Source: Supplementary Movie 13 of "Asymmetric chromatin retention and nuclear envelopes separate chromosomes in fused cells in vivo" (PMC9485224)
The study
In intact brains from third-instar Drosophila larvae, the authors use a pulsed 532 nm laser to fuse a neural stem cell (neuroblast) with a neighbouring, smaller ganglion mother cell (GMC). They then film the resulting hybrid cell to see how chromosomes from the two cells behave.

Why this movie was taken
It shows a hybrid cell expressing RNAi against centrobin (cnb). Earlier work showed that neuroblasts lacking Cnb do not keep an active apical microtubule organizing centre in interphase but regain centrosome activity in mitosis. Cherry::Jupiter (white) marks microtubules and organizing centres; EGFP::Cid (cyan in the labelled frames) marks centromeres. In the matching figure, blue outlines mark neuroblast-derived Cid and orange outlines GMC-derived Cid. Neighbouring cells also carry the markers. Spinning disc confocal; printed clock h:mm:ss, 0:02:00 in the first frame and 0:31:00 in the last. Scale bar 1 µm at first, 2 µm at the end. The last frame is unlabelled and shows a green signal; whether this is Cid recoloured, and whether it is the same cell, is not stated.

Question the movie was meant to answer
Where are the centromeres of each origin relative to the centrosomes and to each other over time when Cnb is reduced?

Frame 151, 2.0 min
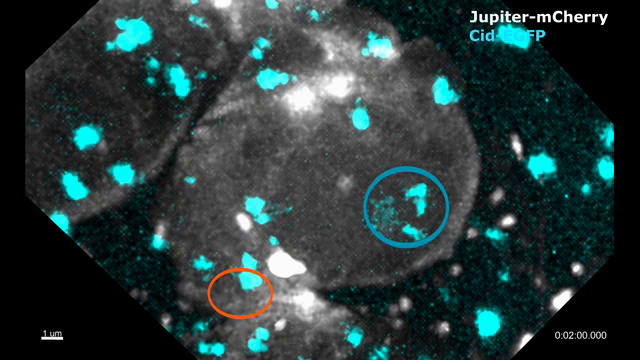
The hybrid combines a large neuroblast with a small GMC, so two chromosome sets and possibly two sets of centrosomes now share one cytoplasm. A neuroblast normally divides asymmetrically, renewing itself and budding off a GMC. In other work, one centrosome stays active through interphase at the apical cortex, where it anchors microtubules and fixes the next spindle axis, while its partner is inactive until mitosis; phosphorylated Centrobin sustains that interphase activity (PMC7433902). Its knockdown therefore tests whether an early organizing centre affects where each parent's centromeres lie before the spindle captures them.

The cell appears to be in late interphase or at mitotic entry: Jupiter shows a rounded body with diffuse microtubule signal and no spindle. Two bright, hazy Jupiter foci lie close together near one edge, probably active centrosomes, though one or both could belong to an overlying neighbour. If they are the hybrid's, they fit centrosome activity returning as mitosis approaches, or incomplete knockdown. The compact, very bright body near the GMC side may be a midbody remnant or another organizing centre.

The marked neuroblast-derived Cid lies near one flank of the large cell, away from the paired foci and with a faint haze of Cid around it that is probably nuclear, while the marked GMC-derived Cid sits at the opposite border. The two groups therefore start apart, without visible alignment on a spindle.

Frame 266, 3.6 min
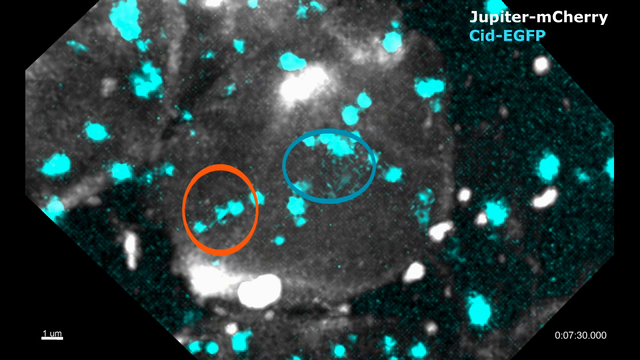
The hybrid is entering mitosis and building a second active organizing centre at the GMC-side cortex, opposite the first. Jupiter is faint there at 4:00 on the printed clock and intense by 6:00 to 7:30, a rise that fits a centrosome recruiting pericentriolar material and nucleating microtubules. This matches earlier work in which Cnb-depleted neuroblasts regain centrosome activity in mitosis, though it could also be a GMC-derived centrosome. The new focus arises beside the compact bright body, which makes that body less likely to be the organizing centre itself.

The opposite pair of foci has drawn into one broad mass, with faint microtubules reaching into the cell, so it more likely belongs to the hybrid.

The marked GMC-derived centromeres leave the border and form a short row inward of the new focus, perhaps pushed or captured by its microtubules. The marked neuroblast-derived group now lies nearer the opposite focus, but its outline jumps between 4:00 and 5:00, so its path is uncertain. The groups are closer yet still separate, with no clear spindle.

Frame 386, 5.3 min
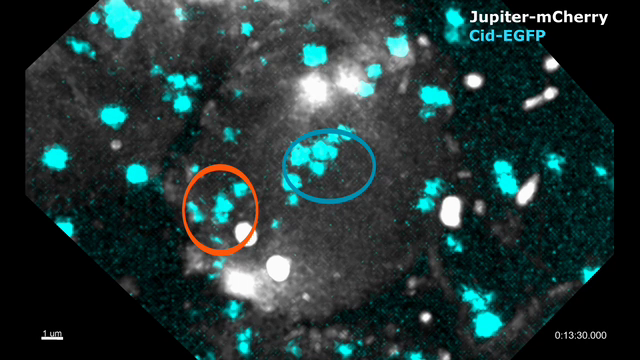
The hybrid now has active organizing centres on opposite sides, but it still has no visible spindle, and the two centromere groups stay apart. From 7:30 to 13:30 on the printed clock, the marked neuroblast-derived Cid gathers from a loose arc into a cluster of spots in mid-cell, nearer the paired foci. The marked GMC-derived Cid rearranges from a row into a looser cluster beside the GMC-side focus, without sustained inward movement. This weakens the idea that microtubules were driving it inward. Each set probably remains in its own nuclear territory, or is held by the nearest centrosome's microtubules; these frames show no clear attachment fibres.

The broad mass opposite the GMC side resolves again into two foci by 11:30, perhaps two centrosomes separating, though one may lie in a neighbour.

The compact bright body splits and one piece drifts into the GMC-side region. Similar bodies wander outside the cell, so the earlier midbody reading now looks unlikely; they may be Jupiter-positive debris.

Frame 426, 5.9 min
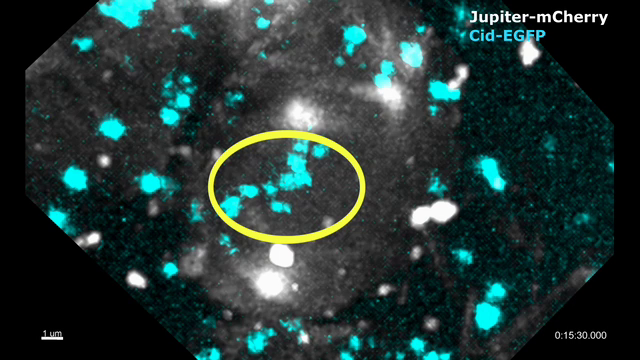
The hybrid brings its two centromere groups close together while they still appear to be in nuclei. Between 13:30 and 14:30 on the printed clock, GMC-derived Cid spots spread inward while the neuroblast-derived cluster extends toward them, until spots bridge the gap. From 15:00 a single outline encloses both, which the movie's opening card defines as merged Cid. The wide separation seen earlier was therefore temporary, even with Cnb reduced, but merged here means close together; it does not show that the parental chromosomes have mixed.

Jupiter shows no fibres among the spots and is no brighter there than in the surrounding cytoplasm, so spindle capture of kinetochores probably does not drive the approach. More likely the chromosomes are in prophase nuclei that astral microtubules and their motors push or pull together, though the envelopes are not labelled. The joined centromeres form an irregular, oblique chain between the GMC-side focus and one of the opposite foci, almost reaching the latter.

The paired foci move from about 2 to 4 µm apart, and by 15:30 the outer one bears a fan of microtubules. That supports two separating centrosomes. If both belong to the hybrid, it has at least three organizing centres and could build a multipolar spindle, but the outer one may still lie in a neighbour.

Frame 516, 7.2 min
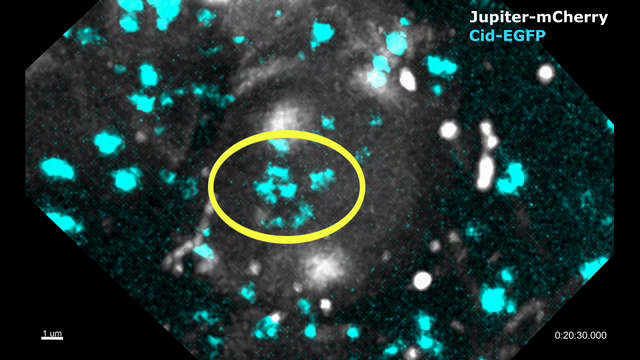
The hybrid appears to be in late prophase, its centromeres rearranging between two opposed centrosomes before any spindle forms. The oblique chain breaks into separate clumps by 17:30 on the printed clock, and from 18:00 to 20:30 it becomes a looser, rounder group between the foci, one spot ending close to the focus opposite the GMC side. Jupiter shows no fibres among the spots and stays about as bright there as in the surrounding cytoplasm, or slightly dimmer, so they are probably still shielded from spindle microtubules by nuclear envelope. The rearrangement then fits condensing chromosomes and nuclei shifted by astral forces, although movement through focus could contribute. There is no metaphase plate. The outline marks merged Cid and gives no parental origin, so this view cannot show whether the two sets mix.

The GMC-side focus shifts about 2.5 µm sideways, mostly by 17:30, then holds steady. It remains about 7 µm from its counterpart, suggesting that two opposed sides are settling.

The outer focus weakens and stays beside bright centromere clusters at or beyond the hybrid's edge. Its earlier separation from the inner focus still fits a sister centrosome of the hybrid, so a multipolar spindle remains possible, but it could also lie in a neighbour.

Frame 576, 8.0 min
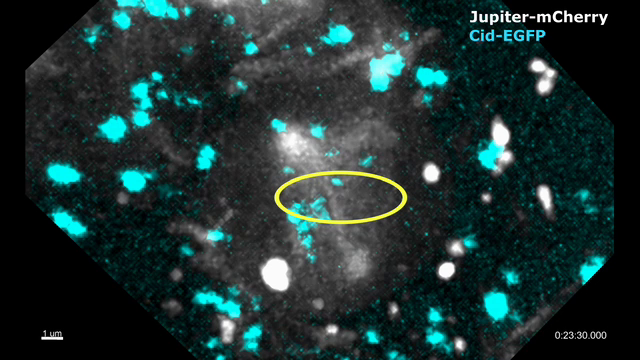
The hybrid is now building a spindle, with microtubules invading the centromere region. From 21:00 to 22:30 on the printed clock the Cid spots lie in a space where Jupiter is roughly 10 to 25% dimmer than in the surrounding cytoplasm. By 23:00 Jupiter there matches the cytoplasm, by 23:30 it exceeds it and streaks run inward from the foci, and the two opposed foci draw about 1 µm closer. This probably reflects nuclear envelope breakdown at about 23:00, and it makes the transition from prophase to prometaphase.

The outer focus leaves the neighbouring centromere clusters and moves about 2.5 µm into the hybrid, ending as a diffuse patch of microtubules beside its former partner. It therefore probably belongs to the hybrid, and a spindle with more than two poles is possible.

The centromeres go from loosely scattered to a compact cluster on one side of the axis, with a tail toward the GMC side and a few spots near the opposite foci. This suggests uneven capture without a plate. The new merged-Cid outline misses much of the cluster and gives no parental origin.

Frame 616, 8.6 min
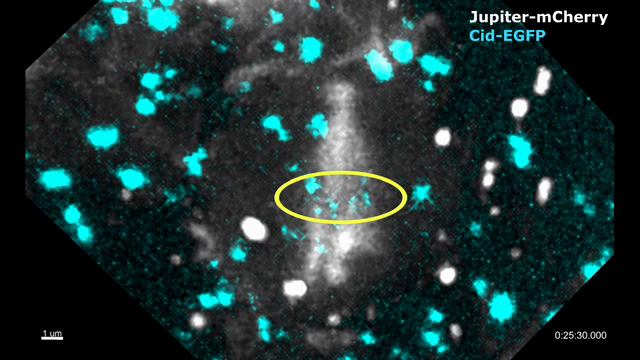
The hybrid has assembled a spindle and is bringing its centromeres into alignment, moving from prometaphase toward metaphase. Between 24:00 and 25:30 on the printed clock, Jupiter condenses from loose streaks into a dense microtubule array joining the two sides. The pole opposite the GMC side moves about 3 µm, bringing the array nearly upright and lengthening it from about 6 to 8 µm, probably by microtubule growth and motor sliding.

The one-sided Cid cluster spreads across the spindle, mostly by 25:00, and thins into a loose band within the outline, with stragglers toward the GMC side. This fits kinetochores gaining attachments to both poles. Parental origin is unmarked, so a shared plate is likely but unproven.

The third, diffuse organizing centre does not rejoin its former partner. At 24:30 it makes a separate arm beside the centromeres, and by 25:30 it has swung past them into the GMC-side half of the array. The spindle is thus briefly multipolar, and the GMC-side end is broad and forked because it is gathering more than one centrosome. Bright Cid near the opposite pole stays behind as that pole moves, so those spots probably belong to a neighbour.

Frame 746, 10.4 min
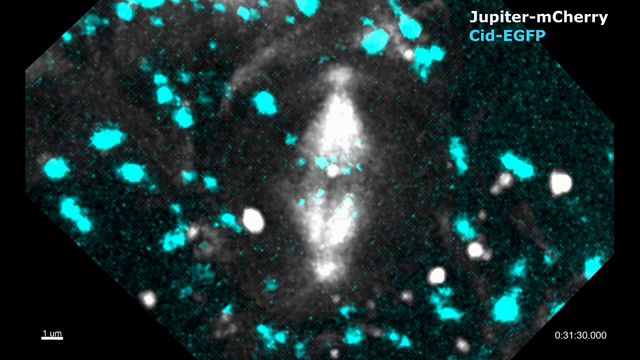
The hybrid completes metaphase and enters anaphase on a bipolar spindle, despite the Cnb RNAi. From 26:30 to 27:30 on the printed clock, the loose Cid band gathers into a plate with a dense and a weaker lobe, which holds until 30:30. At 31:00 it shows two closely spaced rows, and by 31:30 they are about 2 µm apart, so sister centromeres are probably separating after the spindle checkpoint was satisfied and cohesin was cleaved. Jupiter becomes concentrated in two half-spindles with a dimmer zone between the rows, fitting kinetochore fibres shortening as centromeres move poleward.

The forked GMC-side end draws into a single pole by about 27:30, so the hybrid has clustered its extra centrosomes and any multipolar state was transient. In the final frame, two microtubule bundles on that side still converge on one pole.

Centromeres of both origins probably shared this plate, but no parental labels remain, so the movie cannot show here whether they mixed or stayed side by side.

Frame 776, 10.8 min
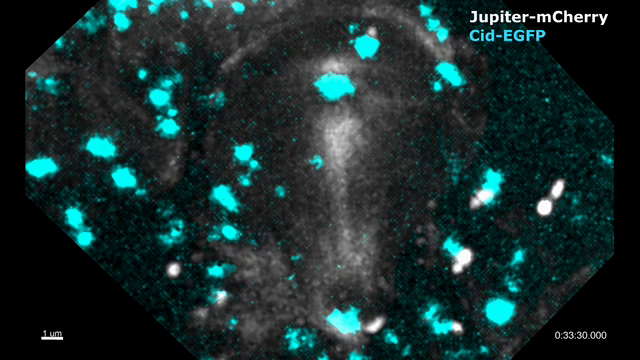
The hybrid runs through anaphase and reaches telophase, sending one compact centromere cluster to each pole. The Cid rows are about 2 µm apart at 31:30 on the printed clock, about 6 µm at 32:00 and 9 µm at 32:30, then slow to about 11 µm by 33:30. Early on, kinetochore fibres shorten: the bright Jupiter half-spindles fade as the centromeres close on the poles. The poles also move from about 9 to 12 µm apart, so spindle elongation contributes, probably by sliding of midzone microtubules.

The remaining microtubules narrow into a central bundle pinched between the clusters, which fits central spindle compaction as cytokinesis begins, although no clear furrow is visible yet.

Each pole receives one group, with no persistent third mass, which argues further against a tripolar division. A small Cid spot falls behind the cluster opposite the GMC side, possibly a lagging chromatid or a neighbour's centromere. Both parental sets probably segregated together, but parental origin remains unmarked.

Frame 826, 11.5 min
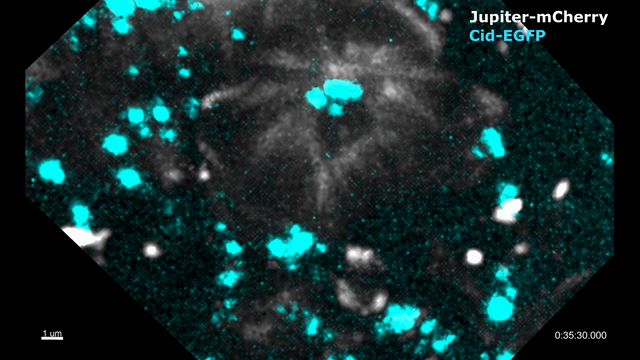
The hybrid completes an asymmetric cytokinesis, dismantles its central spindle and rebuilds a microtubule aster in the larger daughter. At 34:00 to 34:30 on the printed clock the cell outline pinches in on the GMC side of the midzone, leaving a neck about 3 µm wide around the Jupiter bundle below a daughter more than 10 µm across; by 35:00 this daughter looks rounded off. The bundle shortens from the far end into a stub, and by 35:30 it is a faint stem where microtubules converge, probably because the furrow has gathered the midzone toward a midbody, though a focus shift could contribute. The size difference fits a neuroblast-like division surviving both fusion and Cnb RNAi.

Microtubules spread around the retained centromere cluster from 34:30, so centrosomal nucleation persists. That does not conflict with earlier work, since the loss of activity occurs in interphase. The cluster flattens and loosens into several spots, probably as chromatin decondenses. Some Cid came from a nearby group that merged with it in projection, so its composition is uncertain.

The opposite cluster leaves view after 34:00, and its daughter cannot be followed. The trailing Cid spot brightens and joins a group beside the vanishing bundle, making a neighbour's centromere likelier than a lagging chromatid.

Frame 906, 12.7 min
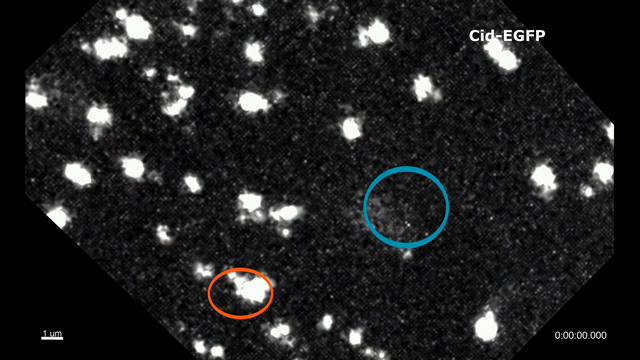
The larger daughter is re-forming an interphase-like microtubule array around one strong organizing centre, and its centromeres are moving away from it. By 36:30 on the printed clock the midbody-like stem is gone and Jupiter radiates from a focus that grows brighter and more compact through 39:00. Its distance from the Cid cluster stays near 1.2 to 1.6 µm until 37:30, then reaches about 3 µm by 39:00. The cluster probably loses its kinetochore link to the pole as the nucleus re-forms and is displaced by nuclear growth or microtubule forces, though it stays compact. Persistent nucleation may mean that centrosome shutdown has not yet occurred: in the same study's film of an unfused Cnb-RNAi neuroblast, a bright apical focus is also present at first and fades over about 6 to 9 minutes. Incomplete knockdown remains possible.

The clock then resets to 0:00 with Cid alone. This is the single-channel view announced on the opening card, so it shows the same hybrid from slightly before the first showing, not the daughter's next state. The GMC-derived group is bright and about 8 to 9 µm from the neuroblast outline, which holds only faint Cid haze, so most of those centromeres are probably out of focus. The two sets start apart.

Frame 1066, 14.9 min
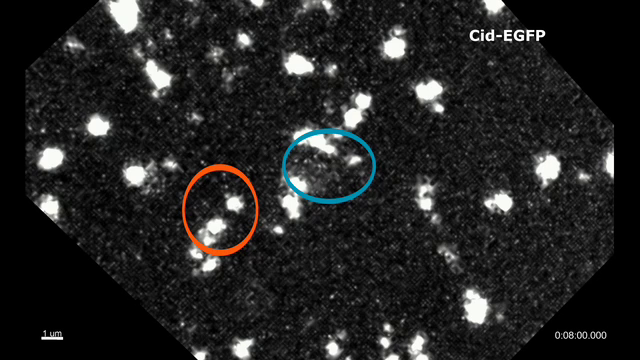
The hybrid is probably entering mitosis with its parental genomes still in separate nuclei. In the Cid-only view, the neuroblast-derived centromeres surround a faint Cid haze, probably a soluble nuclear pool. Few spots are visible at first, but by 5:00 to 8:00 on the printed clock they form an arc around it, fitting centromeres at the nuclear edge, although some probably came into focus. The haze moves roughly 3 µm from the cell's flank toward mid-cell, closer to the GMC side, yet stays confined, suggesting that the nucleus shifts before its envelope opens. The outline's jump between 4:30 and 5:00 is larger than this movement and should not be read as the nucleus leaping.

The GMC-derived group loosens from a compact cluster into a row about 3 µm long, probably as interphase clustering dissolves and chromosomes condense. A gap of about 3 µm still separates the marked groups. Some Cid on the neuroblast group's GMC-facing side may come from a previously unmarked cluster, so its origin is uncertain. Centrosome positions are not visible here.

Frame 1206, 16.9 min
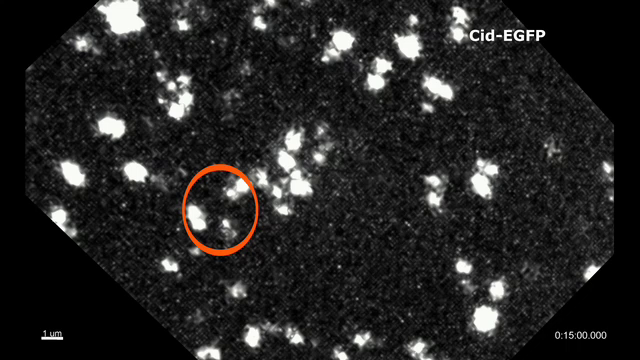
The hybrid begins bringing its two centromere sets together, and most of the approach comes late. From 9:00 to 12:30 on the printed clock, neuroblast-derived Cid resolves into a cluster of spots within its haze, while GMC-derived Cid loosens into an arc around a darker space. This fits chromosomes still arranged within two separate nuclei.

Between 12:30 and 15:00 the neuroblast-derived group moves about 1.5 µm toward the GMC side, and GMC-derived spots extend inward. The gap shrinks to under 1 µm, with small Cid spots bridging it. In the first showing Jupiter forms no fibres between the groups at this time, so the nuclei are probably moved together by forces acting on them from outside, and capture of individual kinetochores comes later. The Cid haze is weaker by 15:00, which would fit an envelope starting to leak, though focus could explain it.

The groups are adjacent at 15:00 but not yet one mass: the GMC outline persists, and a clump at its far side remains about 5 µm from the main neuroblast-side cluster. That clump may be a lagging part of the GMC set or a neighbour's. The neuroblast outline is gone, so the bridging spots' origin is unclear.

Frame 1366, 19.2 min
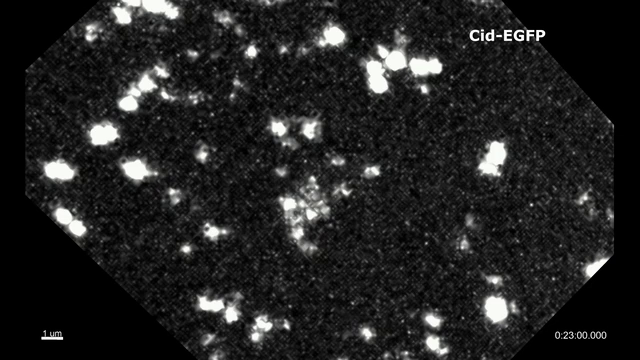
The hybrid brings its two centromere groups into one cluster, largely before spindle microtubules reach them. At 16:00 on the printed clock a chain of Cid spots links the two sides, but by 17:30 they again form two groups about 2 µm apart. By 19:00 they form a single cluster roughly 3 to 4 µm across, with no clear gap reappearing through 23:00. In the first showing Jupiter stays dim among these spots until about 22:30, so the gathering probably reflects nuclei pressed together by outside forces, with kinetochore capture contributing only at the end.

The large Cid clumps then resolve into many smaller spots that keep rearranging until 23:00, which fits interphase clustering dissolving into individual kinetochores, although focus or bleaching could contribute. A straight row at 20:00 does not persist, so it is not a plate. At 22:00 a looser arc of spots bounds a darker space beside the main clump, as centromeres along a remaining nuclear edge would.

The outline marks merged Cid and gives no parental origin, so intermixing is unproven. The farthest clump on the GMC side lies outside it at 16:00 and fades by 17:30; it may have left focus or belonged to a neighbour.

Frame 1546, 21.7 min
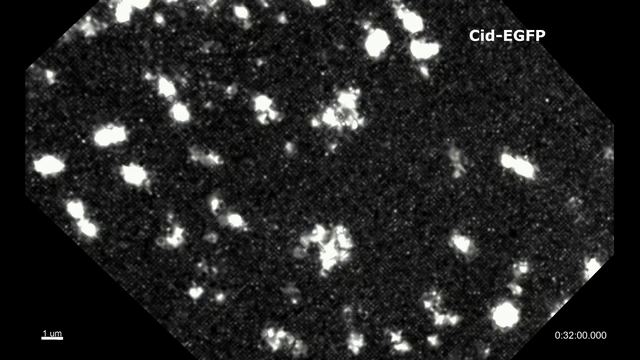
The hybrid aligns its centromeres on one shared plate, then separates sister centromeres in a single rapid step. At 24:30 on the printed clock, Cid briefly forms a large and a small group across the forming spindle, so the gathered set is pulled apart again as microtubules capture it. By 26:00 the spots scatter across the gap, a straggler lagging toward the GMC side, which fits kinetochores still gaining attachments to both poles. From 27:30 they brighten and pack into a band that keeps one dense and one weaker lobe through 30:30. The lobes could be partly segregated parental sets, but the ellipse marks merged Cid and carries no parental identity, and uneven alignment would look similar.

Between 30:30 and 32:00 the band becomes two clusters about 6 µm apart, matching the first showing and fitting abrupt cohesin cleavage. The cluster opposite the GMC side reaches a neighbour's fading centromeres, so its composition is uncertain. Without Jupiter, centrosome positions are not visible.

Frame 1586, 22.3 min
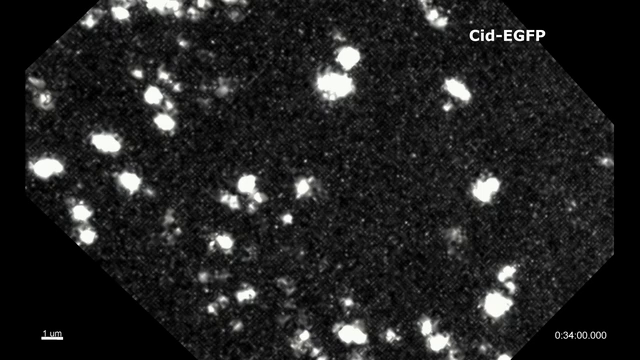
The hybrid is in late anaphase, delivering one compact centromere group to each end of the cell with no persistent third group. The Cid clusters move from about 6 µm apart at 32:00 on the printed clock to 9 µm at 32:30, then slow, reaching nearly 12 µm by 34:00. This matches the first showing and probably reflects kinetochore fibres finishing their shortening while the spindle elongates more slowly. At 32:00 each cluster is a loose collection of spots, but by 32:30 both have packed into short bars lying across the division axis, as expected when centromeres converge near a pole.

The small spot trailing the cluster opposite the GMC side shifts sideways and toward mid-cell alongside a neighbouring Cid group. That shared drift further favours a neighbour's centromere over a lagging chromatid. Neighbours may be moving in as the hybrid furrows, though a focus shift could also explain it.

Another bright Cid body closes on that same cluster by 34:00, so its later composition is uncertain. Parental identity remains unmarked.

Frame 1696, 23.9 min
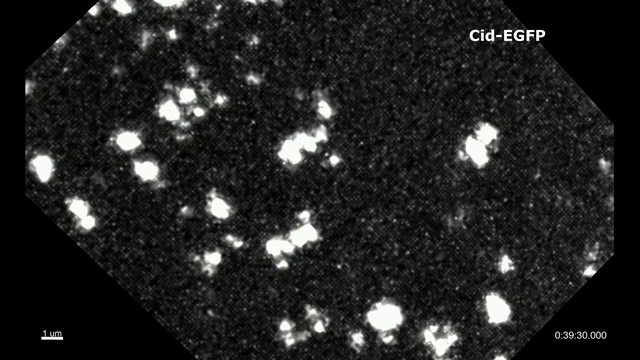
The hybrid's larger daughter is in early interphase, and its centromeres apparently move as one set into the cell as the nucleus re-forms. By 35:00 on the printed clock, the retained Cid cluster and the body that approached it form one short bar, so its composition is still uncertain. The bar thickens and loosens into lobes, fitting chromatin decondensation, but stays clustered.

Between 38:30 and 39:30 the cluster moves about 2 µm inward. A small satellite Cid spot makes nearly the same move while nearby neighbours shift much less, suggesting displacement of a whole nucleus rather than drift. The first showing's 3 µm separation from the organizing centre, reached by 39:00, points the same way. Microtubule pushing is a plausible cause, but Jupiter is not shown. One spot lies behind the main group and may be a neighbour's.

The other daughter cannot be followed confidently among neighbouring centromeres, and parental origin remains unmarked, so inheritance of both sets by each daughter is untested here.

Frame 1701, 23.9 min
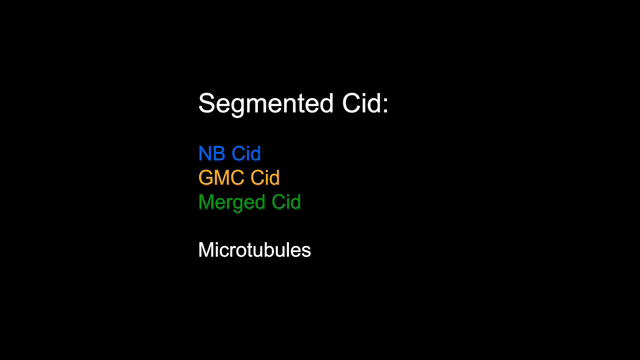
The hybrid and its daughters are not imaged in this interval: the Cid-only sequence ends at 39:30 on the printed clock and a title card follows, so no biological change can be read from it.

The card announces a segmented view with microtubules and three Cid classes: neuroblast-derived, GMC-derived and merged. A merged class implies that the authors stop assigning centromeres to a parent once the two sets come together. The opening card gives the same meaning to the single outline used from 15:00, so "merged" need not show whether the parental chromosomes intermix or stay side by side on the shared plate. Both parents carry the same EGFP::Cid, so origin probably rests on tracking each group from its starting nucleus.

If neighbouring centromeres are left out, such a view should help test when the two sets join and where they lie relative to the centrosomes.

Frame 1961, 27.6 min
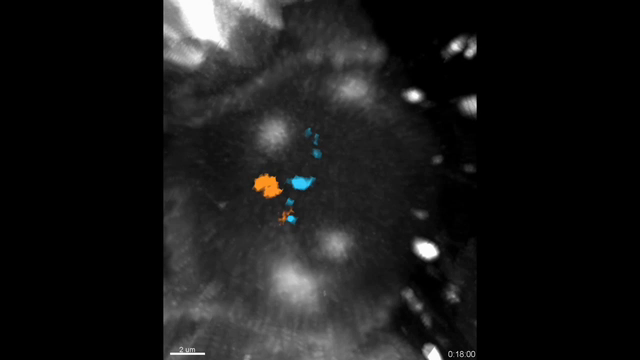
The hybrid draws its parental centromere sets together before they intermix, with the GMC-derived set travelling farther and most of the approach coming in one short step. The centres of NB and GMC Cid are about 6 µm apart in projection at 13:30 on the printed clock, 4 µm at 14:00 and under 3 µm by 14:30. Their edges first touch at 15:00, but the centres then stay roughly 2.5 to 3 µm apart until 17:30 and reach about 2 µm at 18:00. Over this time GMC-derived Cid moves roughly 3 µm into the cell and packs together, while the NB cluster shifts about 1.5 µm and strings out into small spots, one meeting a GMC fragment. No fibres join Jupiter foci to Cid, so astral microtubules probably push or pull whole nuclei.

Jupiter now suggests four organizing centres: the NB-side pair separates from about 2.5 to 5 µm by 16:00, and the GMC-side pair reaches about 3 µm by 18:00. This fits two centrosomes from each parent, active despite Cnb RNAi. Both main Cid groups end about 3 µm from the same NB-side focus, so neither stays with only its own centrosomes.

Both classes remain distinct at 18:00, so the sets lie next to each other inside the outline called merged in the earlier views.

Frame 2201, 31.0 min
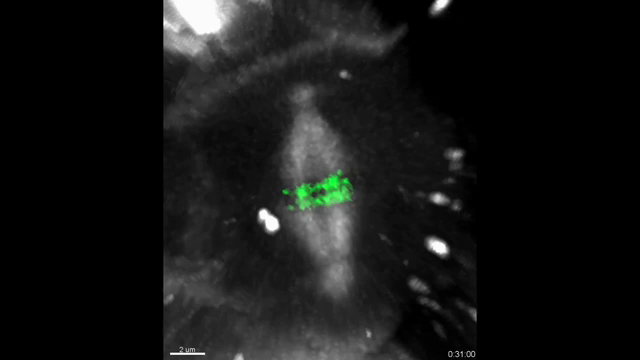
The hybrid sorts four organizing centres into two poles and aligns both parental centromere sets on one shared spindle. From 19:30 on the printed clock NB- and GMC-derived Cid overlap at one or two spots, but at 21:00, the last time they are told apart, GMC Cid is still a compact cluster beside an arc of NB spots, centres about 2 µm apart. From 22:00 all Cid is in the merged class, before any plate exists. The sets therefore meet side by side, and later mixing is untraced.

The centrosomes do not simply pair with their neighbours. At 23:30 two lie on each side. The outer NB-side one then grows a separate microtubule arm and by 26:00 has swept roughly 8 µm around the centromeres to the GMC-side pair, whose fork closes by about 27:30. One pole therefore probably holds one centrosome and the other three, after a transiently multipolar spindle. Minus-end kinesin-14 motors cluster surplus centrosomes in human cancer cells (PMC11850729); fly Ncd may do so here.

Cid spots scattered along the arms at 25:00 pack into a two-lobed plate by 29:00, with two stragglers. At 31:00 two rows lie nearly 1 µm apart, either stretched sister centromeres or the first moments of anaphase. Mitotic bipolarity therefore survives Cnb RNAi.

